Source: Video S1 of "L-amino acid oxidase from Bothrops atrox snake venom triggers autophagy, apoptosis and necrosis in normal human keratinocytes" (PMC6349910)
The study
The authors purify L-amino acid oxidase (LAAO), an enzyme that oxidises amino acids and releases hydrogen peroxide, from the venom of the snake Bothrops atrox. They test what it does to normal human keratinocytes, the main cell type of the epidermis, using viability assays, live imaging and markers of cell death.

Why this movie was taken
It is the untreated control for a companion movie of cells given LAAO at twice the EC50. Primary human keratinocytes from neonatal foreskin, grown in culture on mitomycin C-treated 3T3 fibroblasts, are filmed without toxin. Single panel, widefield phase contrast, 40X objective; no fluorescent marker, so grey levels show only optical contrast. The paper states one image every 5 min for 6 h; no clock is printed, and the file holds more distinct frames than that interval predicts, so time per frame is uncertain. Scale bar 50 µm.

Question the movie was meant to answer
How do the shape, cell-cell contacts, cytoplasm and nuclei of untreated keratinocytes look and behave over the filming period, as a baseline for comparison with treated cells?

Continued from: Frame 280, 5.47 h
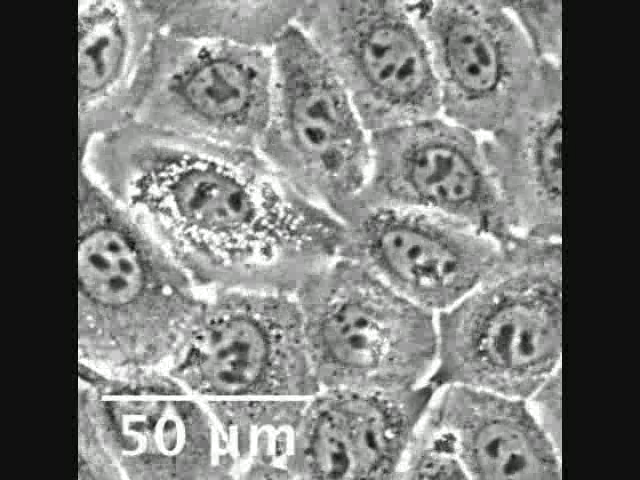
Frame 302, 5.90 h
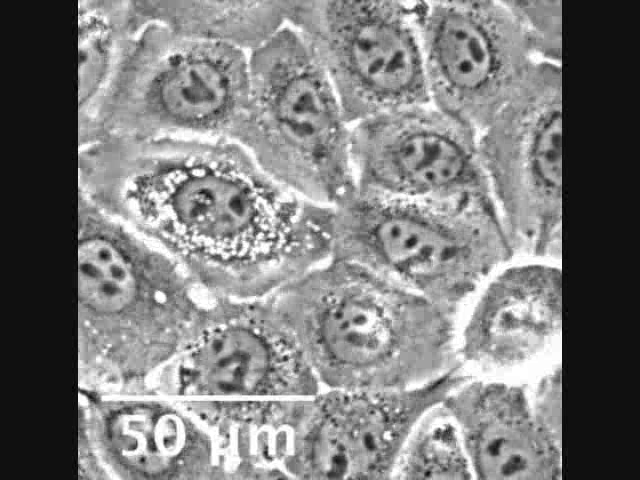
The sheet's quiet phase has ended: the keratinocyte at the lower right edge is almost certainly entering mitosis. Its two elongated nucleoli slimmed and paled while it was still spread, and then nucleoli and nuclear outline vanished abruptly into granular cytoplasm, before its strong halo appeared. That order again fits prophase followed by nuclear envelope breakdown, rather than thickness hiding a nucleus. The cell then pulled in its margins and rose into a dome fringed by fine spikes, probably retraction fibres. A dark, irregular central clump may be condensed chromosomes gathering, but no definite plate or furrow is visible.

Neighbours are drawn out toward the dome by taut strands, probably attachments under tension, and the cell just above it has spread into vacated ground.

The vesicle-rich cell keeps its nucleus and nucleoli, now less covered by vesicles. Its pointed end has shortened behind a sharper border. With no overt death visible, rounding in these untreated cells still reads mainly as division.

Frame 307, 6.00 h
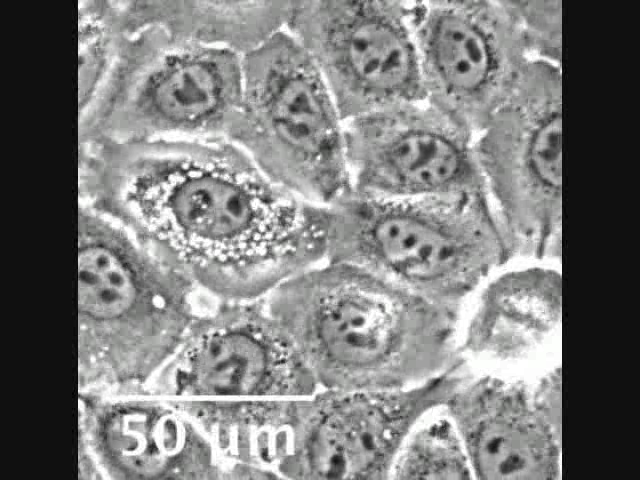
The rounded keratinocyte at the lower right is still in mitosis, and the recording ends before its outcome is visible. Its cell body has become slightly more compact beneath a thicker halo, consistent with continued cortical contraction. The central clump has given way to oblique light and dark bands, perhaps chromosomes and the spindle region. No definite plate, separated chromatin or furrow is visible, so its division remains unproven.

Elsewhere the change is small and comes in one step. Part of the bright seam between the left-edge and vesicle-rich cells has faded, while the pocket where they meet the undivided cell below has become rounder and broader, probably because margins shifted locally. The vesicle-rich cell's vesicles now look like separate round bodies, partly from focus, around an intact nucleus with nucleoli. The untreated sheet thus ends nearly continuous, with mitotic rounding and margin exchange but no overt death seen.

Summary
The untreated keratinocytes form a living sheet that renews itself by division while its cells trade space. Adhesions and the cytoskeleton keep interphase cells flat. A cell entering mitosis releases most of its attachments and rises into a dome tied down by retraction fibres, then splits, and its daughters respread.

Four divisions are clear: a cell rounded at the start (divided by 0.35 h), one at lower left (rounding 0.61 h, divided by 1.02 h), a third (rounding 1.20 h, divided by 1.61 h) and a fourth at the upper edge (rounding 2.71 h, splitting 3.04 h). Cells at the upper-left and right edges probably divided too, but no furrow was seen. From 3.71 to 5.47 h the sheet stayed in interphase, remodelling borders by protrusion and retraction. A last cell rounded at 5.90 h and was unresolved at 6.00 h. The file holds 73 distinct images, as expected for one every 5 min over 6 h, so the labels are close to real time. The second to fourth divisions took 20 to 25 min from first rounding to cleavage, near the roughly 30 min mitosis of RPE1 and A549 cells (PMC4946878, PMC3180452).

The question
The movie answers it clearly for visible morphology and partly for underlying health. Spread cells stay flat and polygonal, with clear outer cytoplasm, perinuclear granules, and oval nuclei with dense nucleoli (0.00, 2.29, 3.71 and 6.00 h). Contacts stay nearly continuous, although clefts open and close. Nuclei disappear around mitosis and become recognisable again in daughters (1.02 to 3.71 h). No overt death was seen, though cells cut by the field edge cannot be judged. Rounding and blebbing are therefore part of the baseline. In the companion treated movie, by contrast, cells fill with bright vesicles and nuclei gain bright rims while the cells stay spread, so nuclear change separates the two better than rounding does. Phase contrast cannot show junction composition, membrane integrity or early apoptosis, and this is one small field.

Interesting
One keratinocyte accumulated refractile vesicles: a crescent by about 1.45 h, encircling the nucleus by 2.29 h and separate round bodies at 6.00 h, around an intact nucleus. Detectable bright granules rose from about 70 at 0.8 h to about 95 at 1.9 h, while a neighbour's did not rise; part of the sudden step near 1.45 h is focus. Vesicles alone are therefore not proof of toxicity. They could be lipid droplets, lysosomes or macropinosomes, reflecting stress or early differentiation. BODIPY, LysoTracker and dextran uptake, with involucrin staining afterwards, would separate these.

Sisters recovered unequally after all four clear divisions, one flattening first. I am confident of the lag but not of its cause: unequal inheritance of adhesions, local space, or differing fate. Live paxillin imaging on micropatterns, followed by lineage tracking, would test this. The fourth pair kept a dark strand across their seam that shortened to a dot by 4.39 h, probably a midbody; a CEP55 or MKLP1 reporter would confirm it.

Nucleoli faded before rounding in the fourth dividing cell and in the last cell, while daughters spread before nucleoli reappeared. The order is fairly secure, although thick cytoplasm may hide early nuclear recovery. It suggests that shape and nuclear programmes are timed separately. Fibrillarin, lamin and histone reporters, imaged confocally at one-minute intervals, would test it.

